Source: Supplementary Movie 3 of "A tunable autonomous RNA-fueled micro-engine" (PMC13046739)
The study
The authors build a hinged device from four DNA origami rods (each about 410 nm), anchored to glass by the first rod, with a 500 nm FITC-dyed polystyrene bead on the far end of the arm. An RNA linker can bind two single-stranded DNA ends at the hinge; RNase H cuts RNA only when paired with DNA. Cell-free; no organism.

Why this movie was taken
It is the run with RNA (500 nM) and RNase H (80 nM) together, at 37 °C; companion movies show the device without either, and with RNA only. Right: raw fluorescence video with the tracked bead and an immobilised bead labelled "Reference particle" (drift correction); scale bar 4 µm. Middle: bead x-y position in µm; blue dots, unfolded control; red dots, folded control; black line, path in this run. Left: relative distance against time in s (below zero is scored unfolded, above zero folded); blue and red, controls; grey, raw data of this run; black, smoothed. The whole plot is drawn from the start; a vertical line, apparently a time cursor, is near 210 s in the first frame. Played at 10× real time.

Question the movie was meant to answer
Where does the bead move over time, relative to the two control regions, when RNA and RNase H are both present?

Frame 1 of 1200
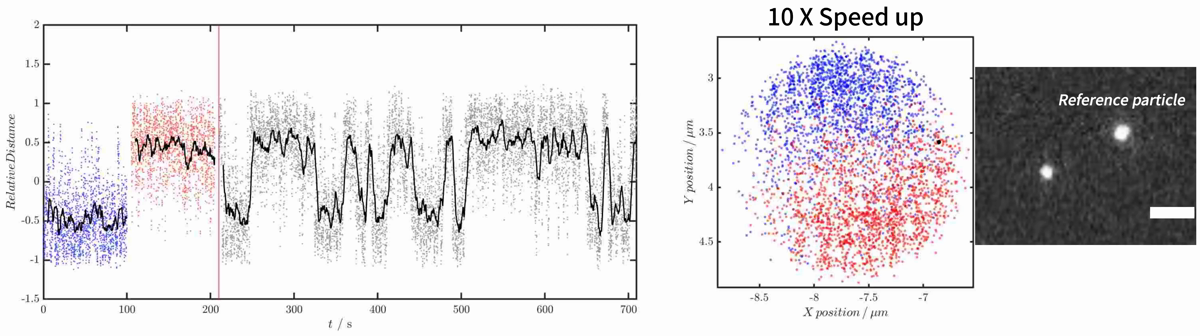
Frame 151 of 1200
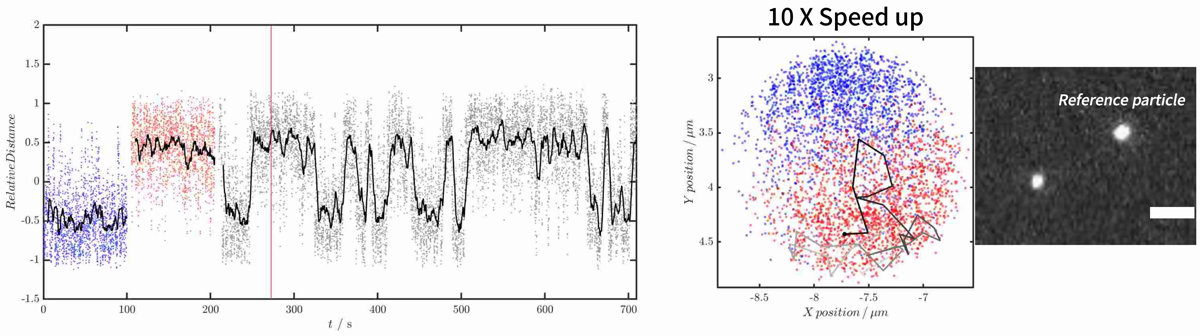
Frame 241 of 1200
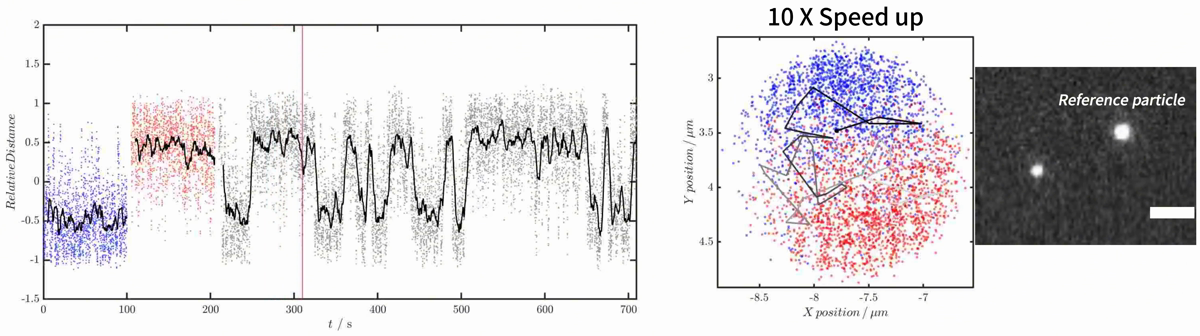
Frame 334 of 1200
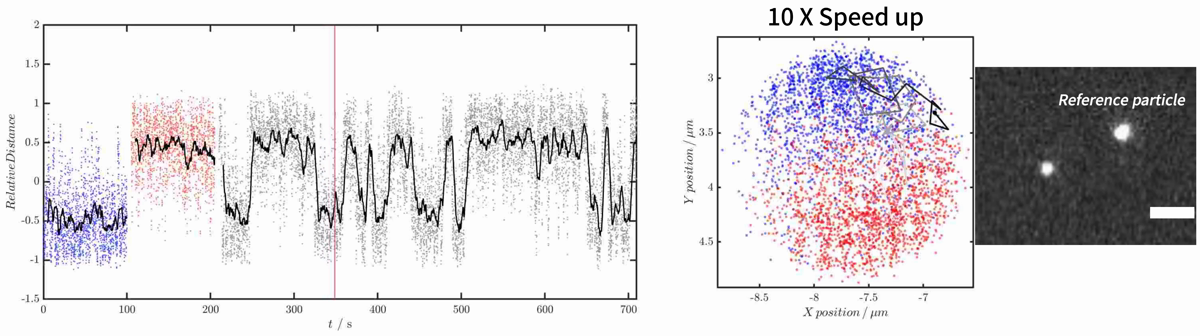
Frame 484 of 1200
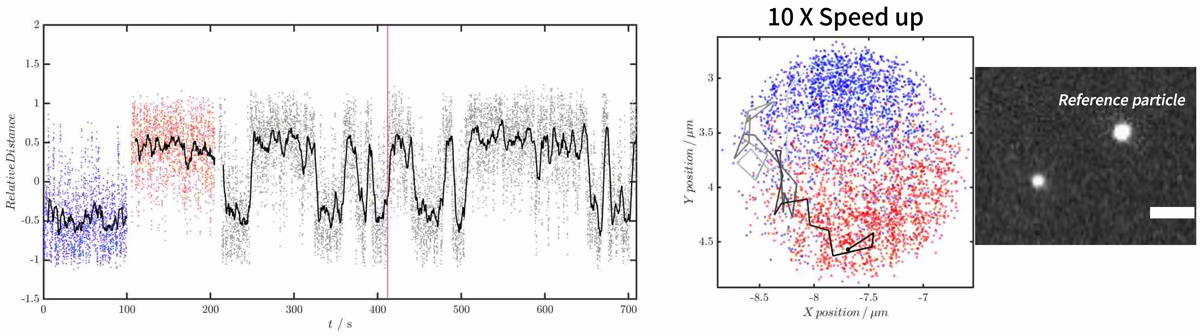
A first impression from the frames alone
One hinge switches back and forth about eight times without settling or visibly wearing out. Seen: the bead makes about eight lasting moves to folded positions and returns to the unfolded level after seven of them. Both levels remain close to those of the controls until the end. The smoothed trace of neither 100 s control crosses zero. Inference: RNA captures the hinge and RNase H releases it repeatedly, so one device runs many cycles in a constant mixture. The bead does not show binding or cutting directly. The RNA-only run is short and used 100 nM RNA rather than 500 nM, so spontaneous release of intact RNA is not excluded.

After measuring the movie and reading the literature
One DNA hinge repeatedly folds and reopens
With RNA and an RNA-cutting enzyme both present, a bead on one DNA hinge moved to the folded side eight times and came back seven times in 500 seconds, which is the behaviour the paper itself reports and measures.

What this film alone cannot show is that cutting causes each reopening. That needs a dead enzyme, an uncuttable linker or a long RNA-only run; none can be run here, and I found none in the parts of the paper read.

What is seen is clear. One DNA hinge, given RNA and RNase H together, folded eight times and returned seven times in 500 s, the eighth fold being cut off by the end of the film. I tracked the bead against the fixed reference bead without using the authors' plot; positions match the plotted axes, and my smoothed track follows the black curve with r = 0.94. A two-state model trained on half of each control movie found eight folded stays of at least 5 s in five of six settings, and no lasting false switch in the held-out halves. The sixth setting gave twelve, and the number of brief switches depends on the model, so the count holds for lasting moves only. The bead visited both sides in four of five 100 s windows, against none of two 100 s control movies. Drift, repeated frames and brightness changes do not explain it. Both positions stay near the controls, within about 0.2 µm given scale-bar error. Seven or eight dwells per state could not reveal slow wear.

The mechanism is inferred, mainly from the paper's own figures. Raising RNase H tenfold at fixed RNA shortens the mean folded stay from 193 to 19.6 s. Even if every opening at the lowest enzyme dose were spontaneous, that would explain at most about 15% of openings at the dose used here; extrapolation to zero enzyme gives about 2%, with an error that includes zero. A hundredfold change in RNA alters the folded stay only from 36.8 to 28.4 s, too little for displacement by other RNA strands to dominate. Long recordings without RNA, and with scrambled RNA plus enzyme, show no folding. The authors' kinetic model fits these data only moderately, but the bound does not depend on it.

This is the source paper's central result: stated in the abstract and text with the movies cited, plotted for about 1,900 s in Fig 2B, and quantified over about 100 particles per condition. Repeated cycling of single origami devices was already known for an engine driven by RNA polymerase (PMC10873200). Nothing is left as new. One editorial oddity: Fig 2C, captioned 500 nM RNA, carries the values of the 50 nM panel, Fig 4C.

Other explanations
1. Spontaneous release of intact RNA: bounded at about 15% of openings or less, best estimate about 2%. Movie 2 is weak evidence: at a 28 s mean dwell a 100 s stay has P = 0.03, at this bead's own 44 s mean P = 0.10. About 4% as main cause.
2. Competing RNA strands displacing the linker: at 80 nM enzyme, 5 to 500 nM RNA changes mean folded dwell only from 36.8 to 28.4 s (Fig 4A-F). The direction is the one this rival predicts, but the size is far too small for a hundredfold change. About 1%.
3. Thermal wandering of a flexible arm: about 11% of single control frames fall on the wrong side, but 5 s averages never do. Explains brief spikes, not lasting switches. About 1%.
4. Drift, focus, splicing or smoothing artefact: ruled against by the reference bead, the frame differences and the raw track. Under 1%.

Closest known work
PMC13046739 (source paper, opened): same device, experiment and conclusion; nothing is left as new. PMC10873200 (passages opened) is the nearest outside paper: a DNA-origami leaf-spring engine that opens and closes repeatedly on transcription by T7 RNA polymerase, static without enzyme or NTPs. Same: single origami machines cycling in constant fuel. Differs: RNA polymerase rather than RNase H, and a nanometre FRET readout rather than a micrometre bead. PMC8886854 (RNase H on single RNA:DNA hybrids; abstract opening only, not opened) is background.

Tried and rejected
First automatic tracking of the control movies caught the panel edge; redone with a tighter window. The digitised curve has false spikes at axis tick marks every 100 s, so the apparent positive unfolded-control value was not used. The first two-state model was trained and tested on the same controls, which is circular; it was repeated with held-out halves. The earlier statement that levels agree within about 0.15 µm was too tight: by thirds the largest gap is 0.17 µm, and the scale bar adds uncertainty. The 147 s folded stay looked long: its chance as the longest of seven is 0.04 or 0.09 with single-exponential dwells of 28.4 or 34 s. The paper finds a broader double-exponential distribution with folded dwells beyond 200 s (Supp Fig 6), so it is not called anomalous, though it is on the long side. The count of 8 lies within the simulated 95% ranges of 5-13 or 3-11.

